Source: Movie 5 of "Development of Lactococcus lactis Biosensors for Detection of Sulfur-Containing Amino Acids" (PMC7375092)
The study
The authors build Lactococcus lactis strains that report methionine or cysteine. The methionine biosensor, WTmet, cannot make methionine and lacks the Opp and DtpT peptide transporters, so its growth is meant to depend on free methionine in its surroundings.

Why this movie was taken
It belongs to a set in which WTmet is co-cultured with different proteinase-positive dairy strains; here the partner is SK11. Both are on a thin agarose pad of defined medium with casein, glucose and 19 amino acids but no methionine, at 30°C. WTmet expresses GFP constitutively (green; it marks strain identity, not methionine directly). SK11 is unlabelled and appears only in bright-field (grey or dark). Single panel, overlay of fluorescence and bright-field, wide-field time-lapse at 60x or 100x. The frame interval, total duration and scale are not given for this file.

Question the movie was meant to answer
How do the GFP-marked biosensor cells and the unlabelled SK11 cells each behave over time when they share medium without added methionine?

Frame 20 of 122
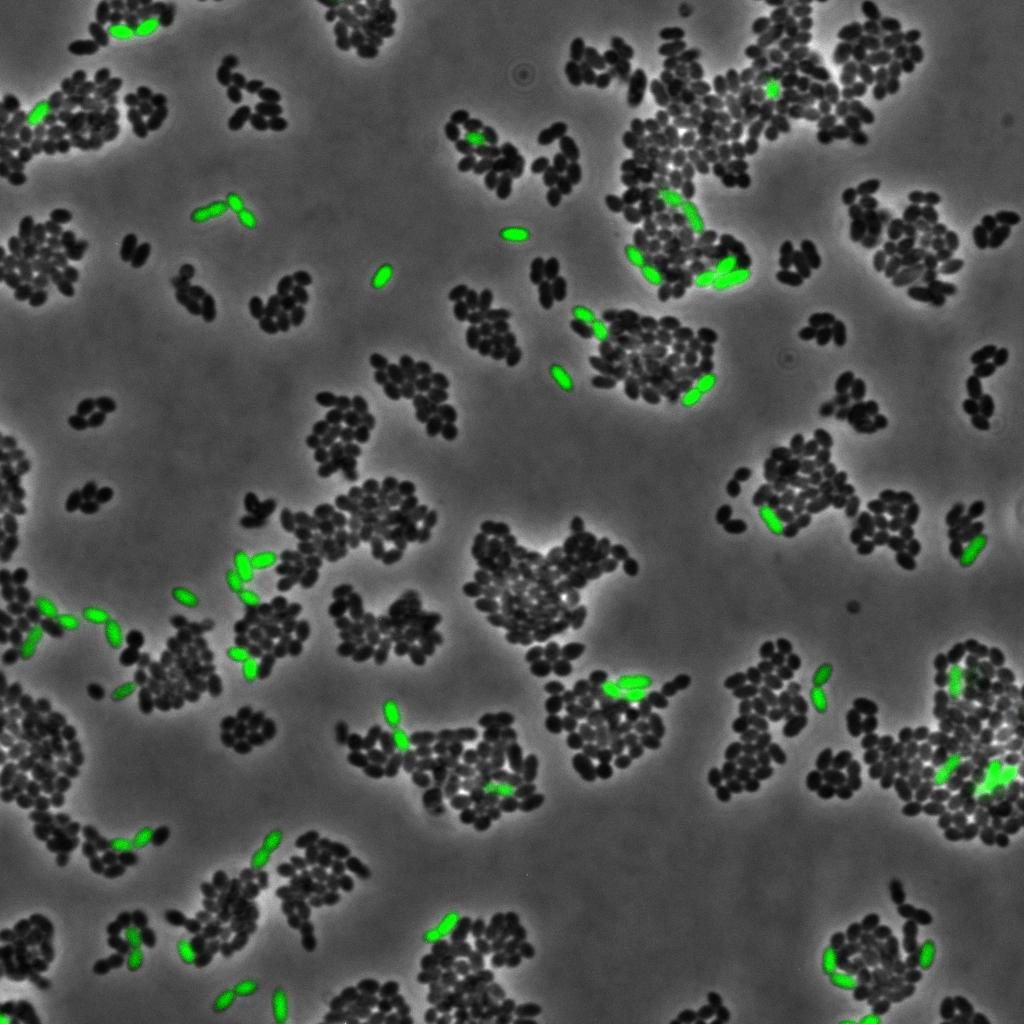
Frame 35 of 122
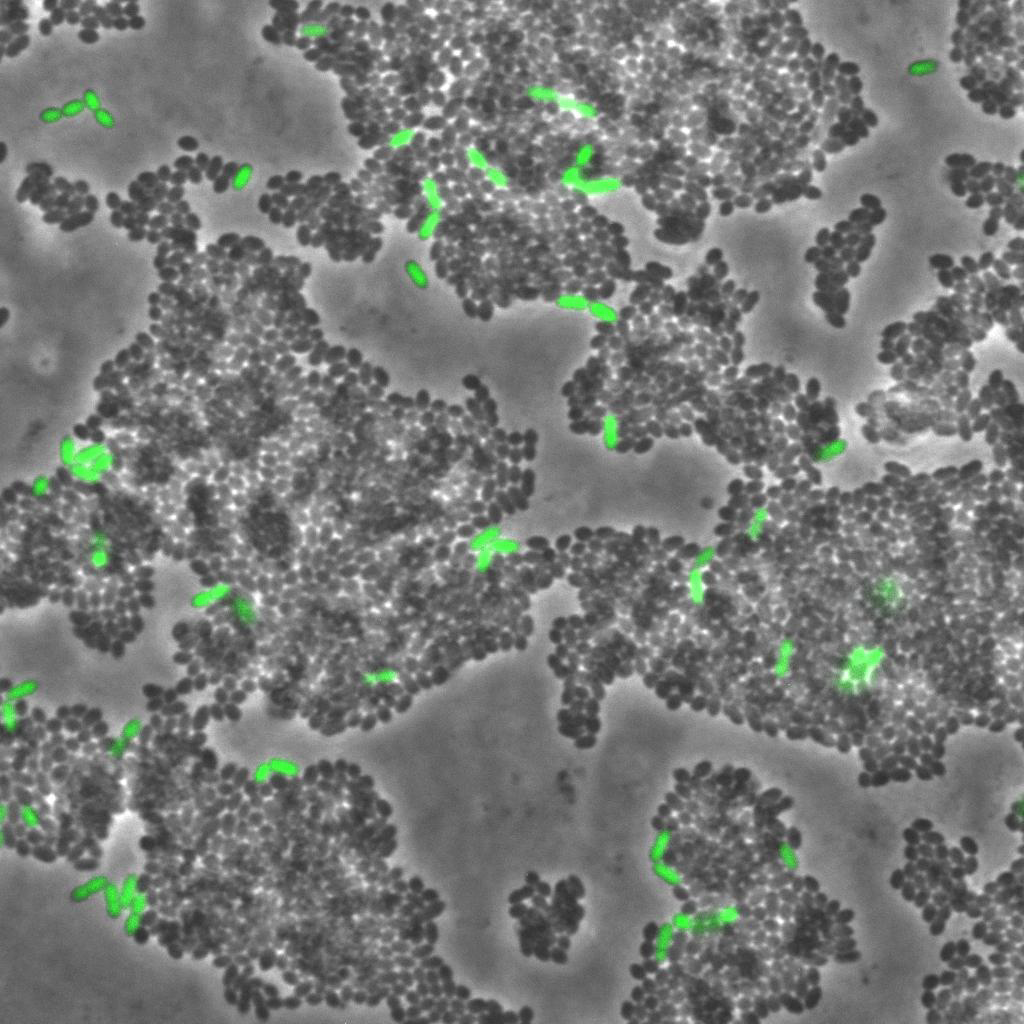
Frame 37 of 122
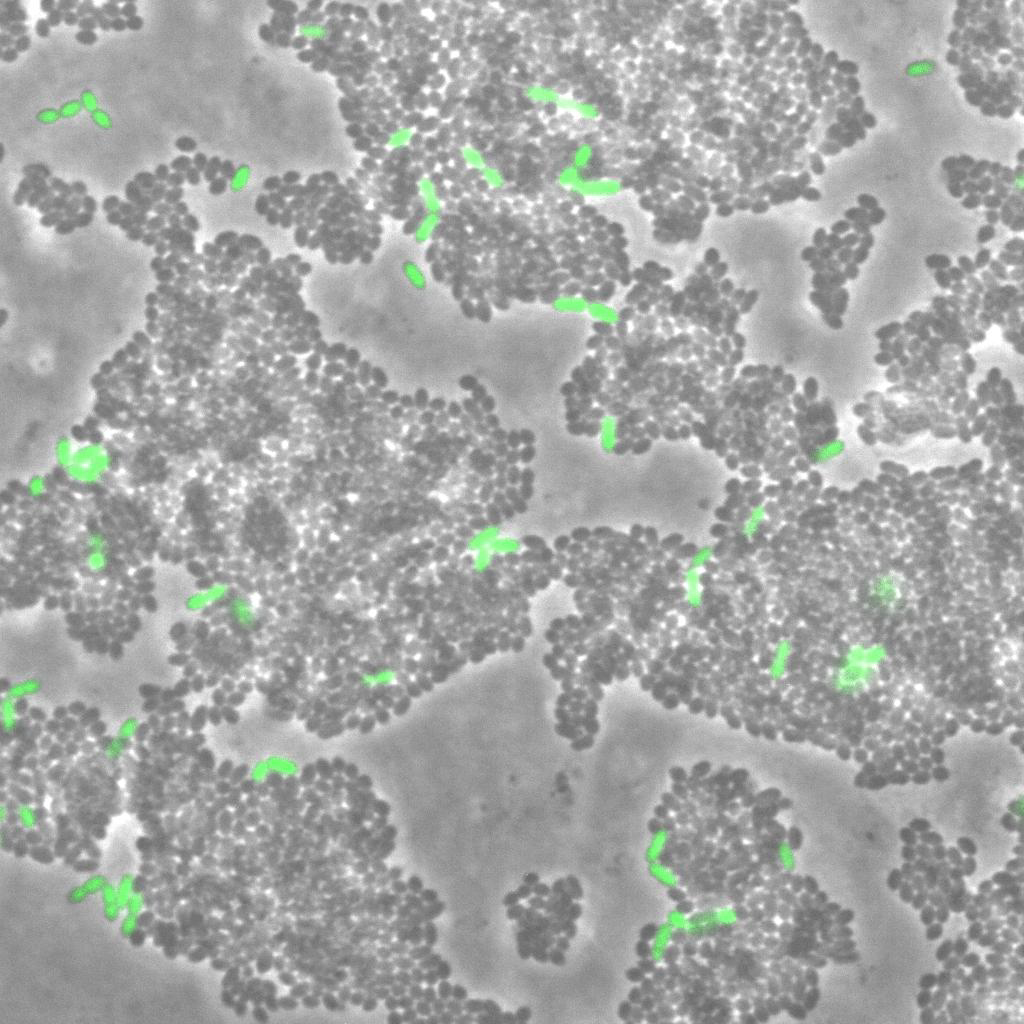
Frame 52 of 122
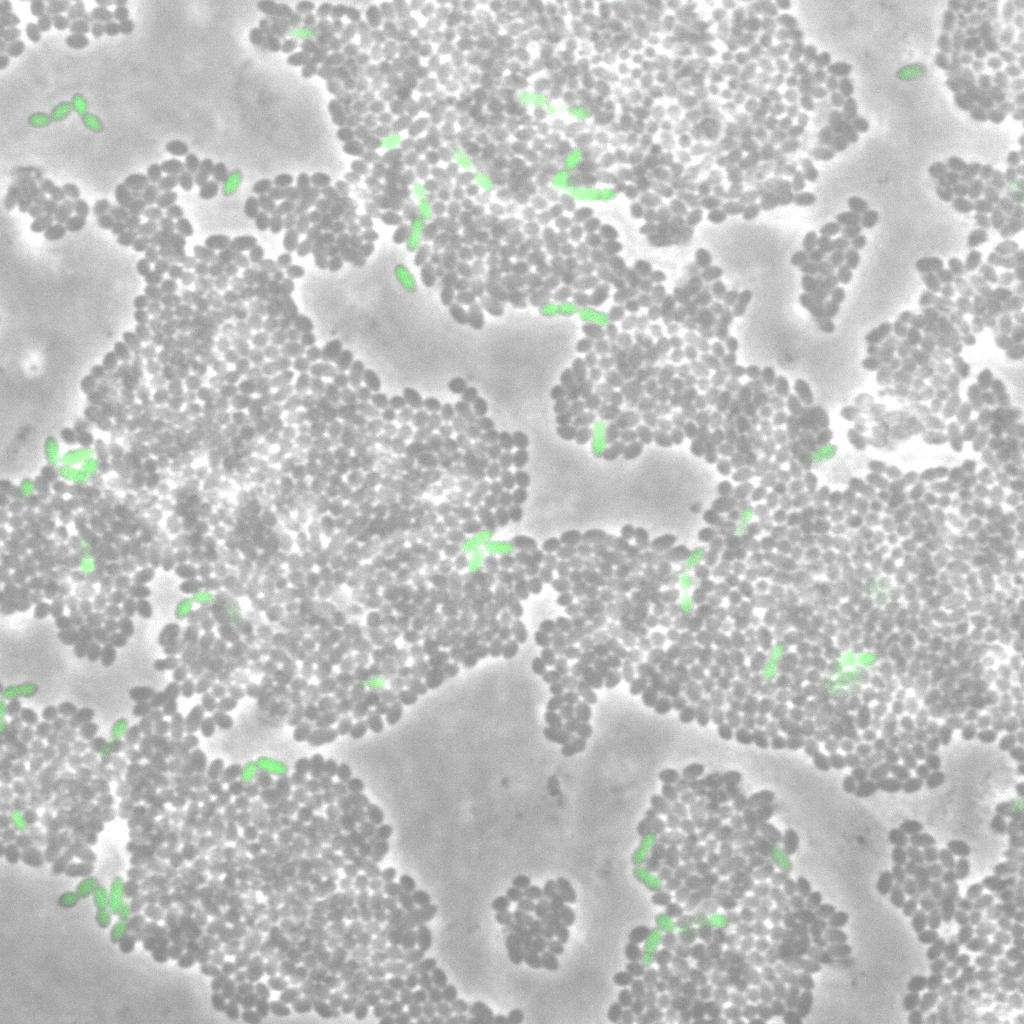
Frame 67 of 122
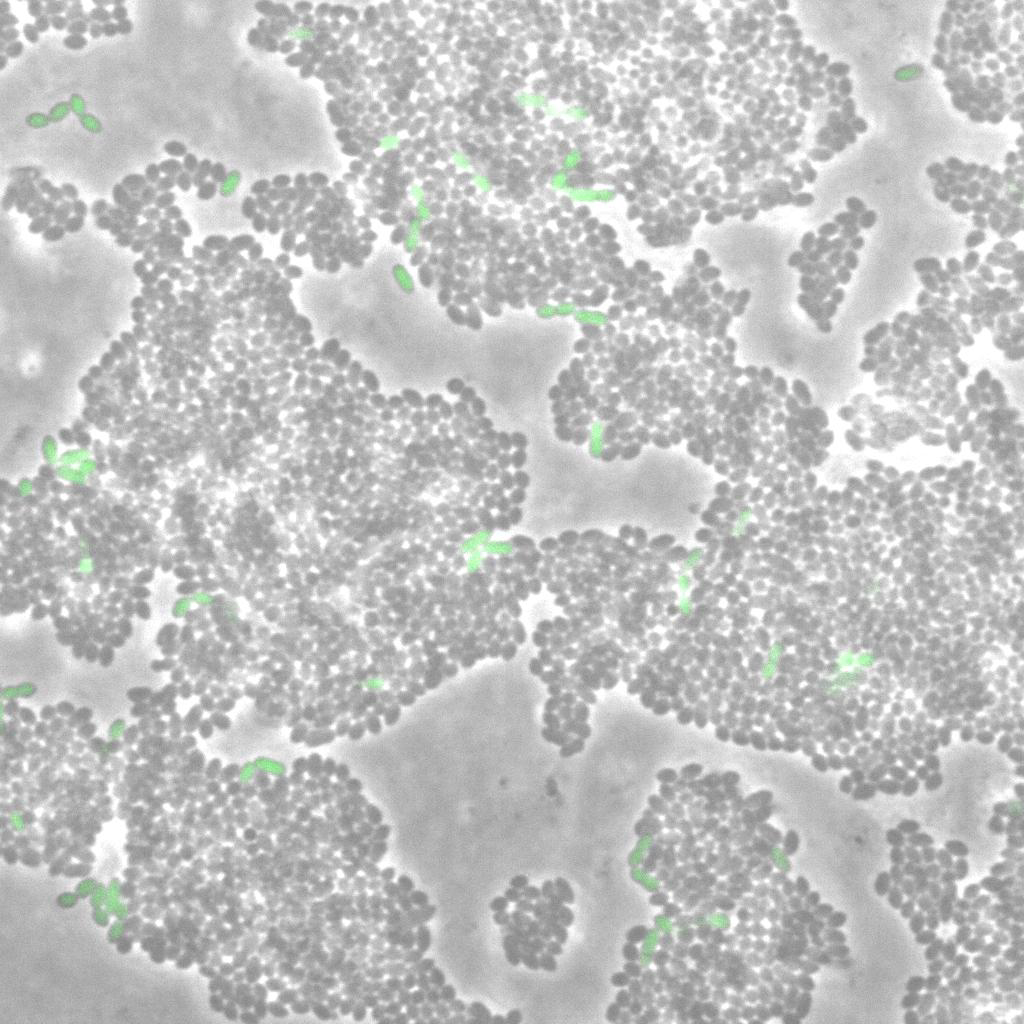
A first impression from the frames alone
SK11 stops in small clusters and large sheets alike while the whole pad turns bright and hazy. Seen: the agarose brightens from about frame 31 to the 40s, and SK11 margins then stop moving everywhere, even where there is room to spread. Known: L. lactis makes lactic acid, and casein aggregates near its isoelectric point. Inference: the casein may act as an unplanned pH indicator, so that one acid threshold clouds the pad and halts growth. A nutrient running out at the same time, or a lighting change, could look similar.

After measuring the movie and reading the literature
Casein pad clouds as growth slows
In all four milk-protein movies opened, the gel turned hazy across the filmed field around the time bacterial growth tailed off, probably because acid clumped the protein, but no pH was measured and acid need not be what stopped growth.

First, what is missing. No pad pH was measured, no casein-free pad had matched biomass, and glucose was not varied. Acid as the cause of the haze, and of the arrest, is therefore inferred.

What is seen: in the SK11 movie the background is constant to frame 31, then rises smoothly, passing half at frame 36 and 90% at frame 40. Dark and bright pixels both shift upward while contrast shrinks, as scattered light would do and a brighter lamp would not. Six of six agarose spots reach half-rise within half a frame. Three of three measured clusters, two small and bordered by open agarose, slow over the same frames, from about 0.05 per frame before frame 31 to nearly nothing after 45. Crowding is a poor explanation.

Haze repeats in 3 of 3 other casein movies, at partner-specific times (10% at frames 66, 67 and 32). Growth falls in the same broad window in each, but the measures differ. Sensor GFP area slows from about frame 65 in WW4 and 69-73 in IPLA838, ending near 90 and 80. Coverage and texture fall over frames 31-40 in WT PrtP+. Against a common threshold, WW4 coverage and texture already decline before the 10% haze frame. Two of two casein-free movies stay nearly flat, yet growth stops there too. That control is imperfect because those fields hold less biomass and have limiting sulfur amino acids.

Acid-driven casein aggregation is the best explanation of the haze; proteolysis-driven clouding cannot be separated, since all four casein partners are PrtP+. That one acid threshold halts growth is not established. Glucose exhaustion is a strong rival: the pad holds 0.5% glucose, an amount that in another medium ran out as L. lactis stopped and pH settled at 5.

The paper calls these end points the beginning of stationary phase. Figure 4 shows mottled agarose for IPLA838, while Figure 5 shows no evident haze in WT PrtP+ at 7 h. The passages read do not discuss haze. Acid casein gelation and bulk acidification around small colonies are known, and limited searches found no paper using such haze as a gauge. This is ordinary dairy chemistry in a new setting, chiefly a caution for measuring brightness in these movies.

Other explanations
Haze: (1) lighting, exposure or display scaling, about 0.04. For: single-step render jumps exist. Against: multi-frame rise, added offset with contrast loss, partner-specific timing, mottled agarose, absence in 2 of 2 casein-free movies. (2) Focus change or drying, about 0.03. Against: cells stay resolved, and the field is aligned within about 4 px after frame 41. (3) Casein clouded by proteolysis rather than acid, about 0.08. For: 4 of 4 casein partners are PrtP+, so these movies cannot separate it. Against: it coincides with fermentation ending, which is weak evidence. Remainder (about 0.08): other precipitates.
Main cause of arrest: (4) glucose exhaustion, about 0.4. For: PMC9088255 finds that 0.5% glucose, the level used here, runs out as growth stops and pH settles at 5, though in GM17 medium. Against: no glucose measured. (5) acid inhibition, about 0.25. For: growth falls during the haze rise. Against: WW4 slows before 10% haze; casein-free arrest without haze. (6) amino-acid or other nutrient limitation, about 0.25. For: no free methionine supplied. (7) crowding, about 0.03: clusters beside open agarose stop too. Remainder unresolved.

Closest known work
Nearest opened: PMC9088255 (passages). Same: L. lactis at 0.5% glucose, arrest coinciding with the end of acidification at pH 5. Differs: batch GM17, no casein pad, no imaging.
PMC4664638 (passages): review of colonies in agar and model cheese; small dense colonies can shift bulk pH without measurable microgradients. Differs: pH by dye or electrode, no haze.
PMC6318694 (passages): acidified sodium caseinate gels near its isoelectric point, seen by light microscopy. Differs: chemical acidifier, no bacteria.
PMC7375092 (opened, source): same movies; haze not discussed in passages read.
Not opened, abstracts only: PMC10048486 (image analysis of acid casein gelation), PMC4415405 (diffusion in L. lactis colonies), PMC4351631 (pH imaging in cheese).
Left as new: only the description that haze accompanies slowing growth in 4 of 4 casein co-culture movies opened.

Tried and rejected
A first multiprocess segmentation returned nothing; redone. Texture coverage fails on nearly empty early frames of Videos 1 and 3, and dark-pixel area is unstable under haze, so neither was relied on alone. The earlier report dismissed the WW4 texture result (half-fall near frame 62); I now keep it as contrary evidence, because GFP area (slowing from about 65, ending near 90) measures the WTmet sensor cells, not WW4. GFP fading was not interpreted: green clips at 255 as background rises. GFP area in Video 9 shrinks for the same reason and is not a growth measure there. Six spots gave no clear outward gradient of haze onset.

